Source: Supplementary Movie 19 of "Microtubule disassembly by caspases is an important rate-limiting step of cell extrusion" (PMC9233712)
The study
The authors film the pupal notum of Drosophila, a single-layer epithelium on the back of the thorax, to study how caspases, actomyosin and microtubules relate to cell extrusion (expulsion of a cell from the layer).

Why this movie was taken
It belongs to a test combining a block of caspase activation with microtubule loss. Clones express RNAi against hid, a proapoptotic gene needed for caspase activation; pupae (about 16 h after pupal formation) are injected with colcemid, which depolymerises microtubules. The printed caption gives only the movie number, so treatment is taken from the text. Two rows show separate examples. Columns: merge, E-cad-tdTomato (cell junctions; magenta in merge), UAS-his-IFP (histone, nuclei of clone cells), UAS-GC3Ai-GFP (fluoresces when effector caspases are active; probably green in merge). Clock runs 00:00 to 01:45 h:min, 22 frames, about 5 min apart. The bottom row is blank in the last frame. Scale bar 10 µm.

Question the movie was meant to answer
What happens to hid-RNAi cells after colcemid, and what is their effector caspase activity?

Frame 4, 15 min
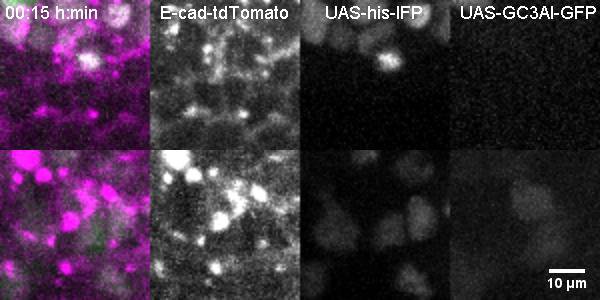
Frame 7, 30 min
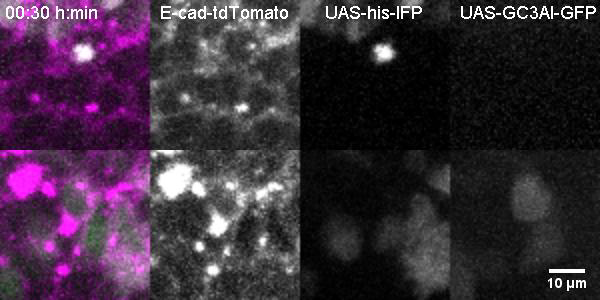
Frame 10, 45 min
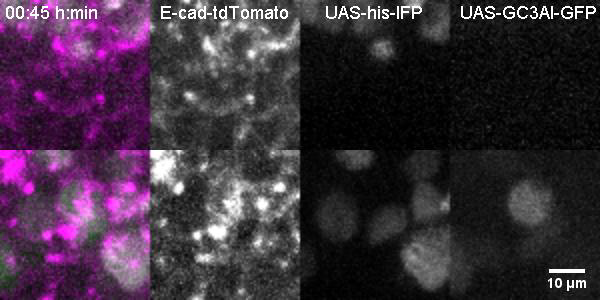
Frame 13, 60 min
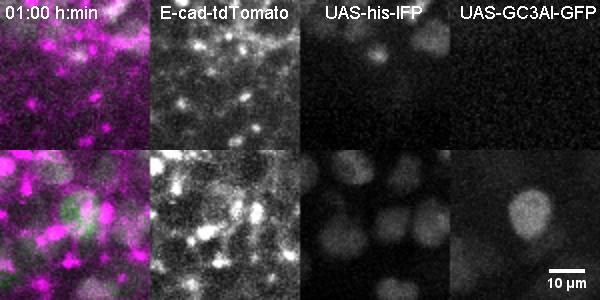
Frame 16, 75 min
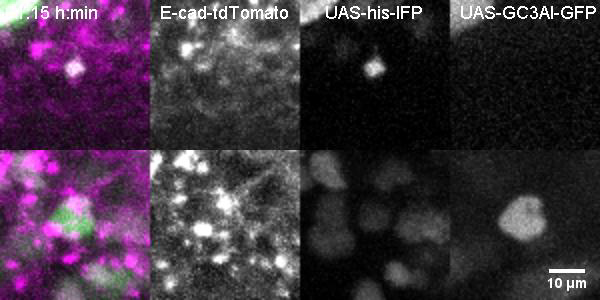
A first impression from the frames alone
A hid-RNAi cell contracts its outline and then loses its condensed nucleus while GC3Ai stays at background. Seen: the E-cadherin outline around the nucleus falls from about 190 µm² at 5 min to about 105 µm² at 40-45 min while a nearby junction persists. It then becomes untraceable, and the compact nucleus is gone from 95 min. GC3Ai stays at background throughout. Known: loss of cells from the notum normally depends strongly on caspases. Inference: with microtubules removed, apical contraction and exit may go ahead without effector caspases. The last steps coincide with plane shifts, so exit itself is not proven.

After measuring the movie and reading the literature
Caspase-negative cell shrinks; authors' own extrusion example
In a fly skin lacking microtubules, one cell that cannot switch on its death gene hid shrinks its surface outline with no detectable caspase signal, and the authors made this movie to show that event, although its final exit cannot be seen here.

In the pupal notum, cells normally leave the epithelium only after caspases are activated. The first reader noticed a hid-RNAi cell that shrank, kept a dark caspase sensor and then lost its nucleus, and suggested microtubule loss had removed the need for caspases.

What could not be tested comes first. There are no basal planes, no mock-injected match, no check that this cell expresses enough sensor, and no mitotic or microtubule marker. Exit and cause are therefore untested here. All measurements below concern one cell.

The shrinkage is supported for the first hour. A closed-contour trace fell from about 180 µm² to about 105 at 45-50 min and 47 at 60 min, by the printed bar, with lower-field sharpness steady. A second tracker gave 150 to 46 µm². Of five distinct neighbour traces, two grew, one was about unchanged, one fell mildly, and one fell as much as the target; that one sits at the crop edge with low contrast. Absolute areas are uncertain because cells look large for this bar.

The sensor stayed dark. GC3Ai began slightly above local background (+4.2 grey levels), declined, and was within two levels from 30 min. A bright object was detected in the same row at 75-85 min, and the lower cell brightened strongly. In untreated Movie 13, by contrast, the shrinking cell is GC3Ai-bright from the start.

The last step is not seen. At 95 min both E-cadherin and histone images decorrelate and other nuclei appear, so the nucleus may only have left the plane.

The finding is the authors' stated result. The movie legend calls the top row an extrusion without sign of GC3Ai activation, Figure 6h prints this cell, and the Figure 6j inset counts 21 of 38 negative extrusions in colcemid against 2 of 9 in mock. Text and abstract say microtubule depletion bypasses caspases. Movie 18 agrees in direction, 33 in-clone marks against 3, not normalised.

One feature goes unremarked in the passages read: the nucleus stays compact and bright for 90 min. Because colcemid blocks mitosis, arrest is a rival cause in this cell, as is pyknosis. Evidence against arrest as a general route is thin: about 4 of 14 Movie 18 events are legible and show small cells shrinking, and enlarged Movie 20 cells stay. Zebrafish vSrc cells are a precedent for caspase-negative exit at mitosis.

Verdict: contraction and dark sensor supported in one cell, exit unproven, already in the paper.

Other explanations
Probabilities are judgements and overlap.
1. Mitotic arrest contributes in this cell (about 30%). For: compact bright nucleus for 90 min without clear fragmentation; colcemid blocks mitosis. Against: in Movie 18 only about 4 of 14 sampled marks are legible by eye, and those show small cells shrinking beside larger ones; enlarged cells in Movie 20 stay; the GC3Ai-positive bottom cell shows no comparable compact nucleus. No mitotic marker, so untested.
2. Focus or projection change: about 15% for the contraction (sharpness stable, most neighbours not shrinking, but one did); about 85% for the abrupt nuclear disappearance.
3. Caspase active but sensor too weak here (about 10%). The cell expresses UAS-histone, but its sensor level is unmeasured.
4. Passive compression by neighbours (about 25% as contributor). For: two neighbour traces grew; a reviewer raised tissue-wide extrusion after colcemid.
5. Non-caspase death with pyknosis (about 20%). Not separable from mitotic condensation here.

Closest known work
PMC9233712 (opened; the source): same movie, same cell, same claim. Left as new: only the unremarked compact nucleus, in 1 cell. PMC6224566 (passages opened): vSrc cells in zebrafish extrude in early mitosis, negative for cleaved caspase-3; differs by oncogene, apical/basal splitting and tissue. PMC7132200 (search abstract only): Drosophila cells downregulate E-cadherin on mitotic rounding; the abstract opening does not mention colcemid or extrusion. Searches on mitotic arrest and extrusion gave nothing closer; limited search.

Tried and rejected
Nuclear loss as proof of exit: rejected, both channels decorrelate at 95 min. Outline after 65 min: rejected, unstable and low contrast. First upper-left GC3Ai maximum contaminated by label text; replaced by a check. Top-row nuclei segmentation merged with label text in many frames. Neighbour control: kept, but only five distinct traces, one contrary and at the crop edge. Mitotic arrest as a general route: neither shown nor excluded; the Movie 18 sheet has about 4 of 14 legible events. My earlier draft said most sampled events looked ordinary; that was too strong and is withdrawn.

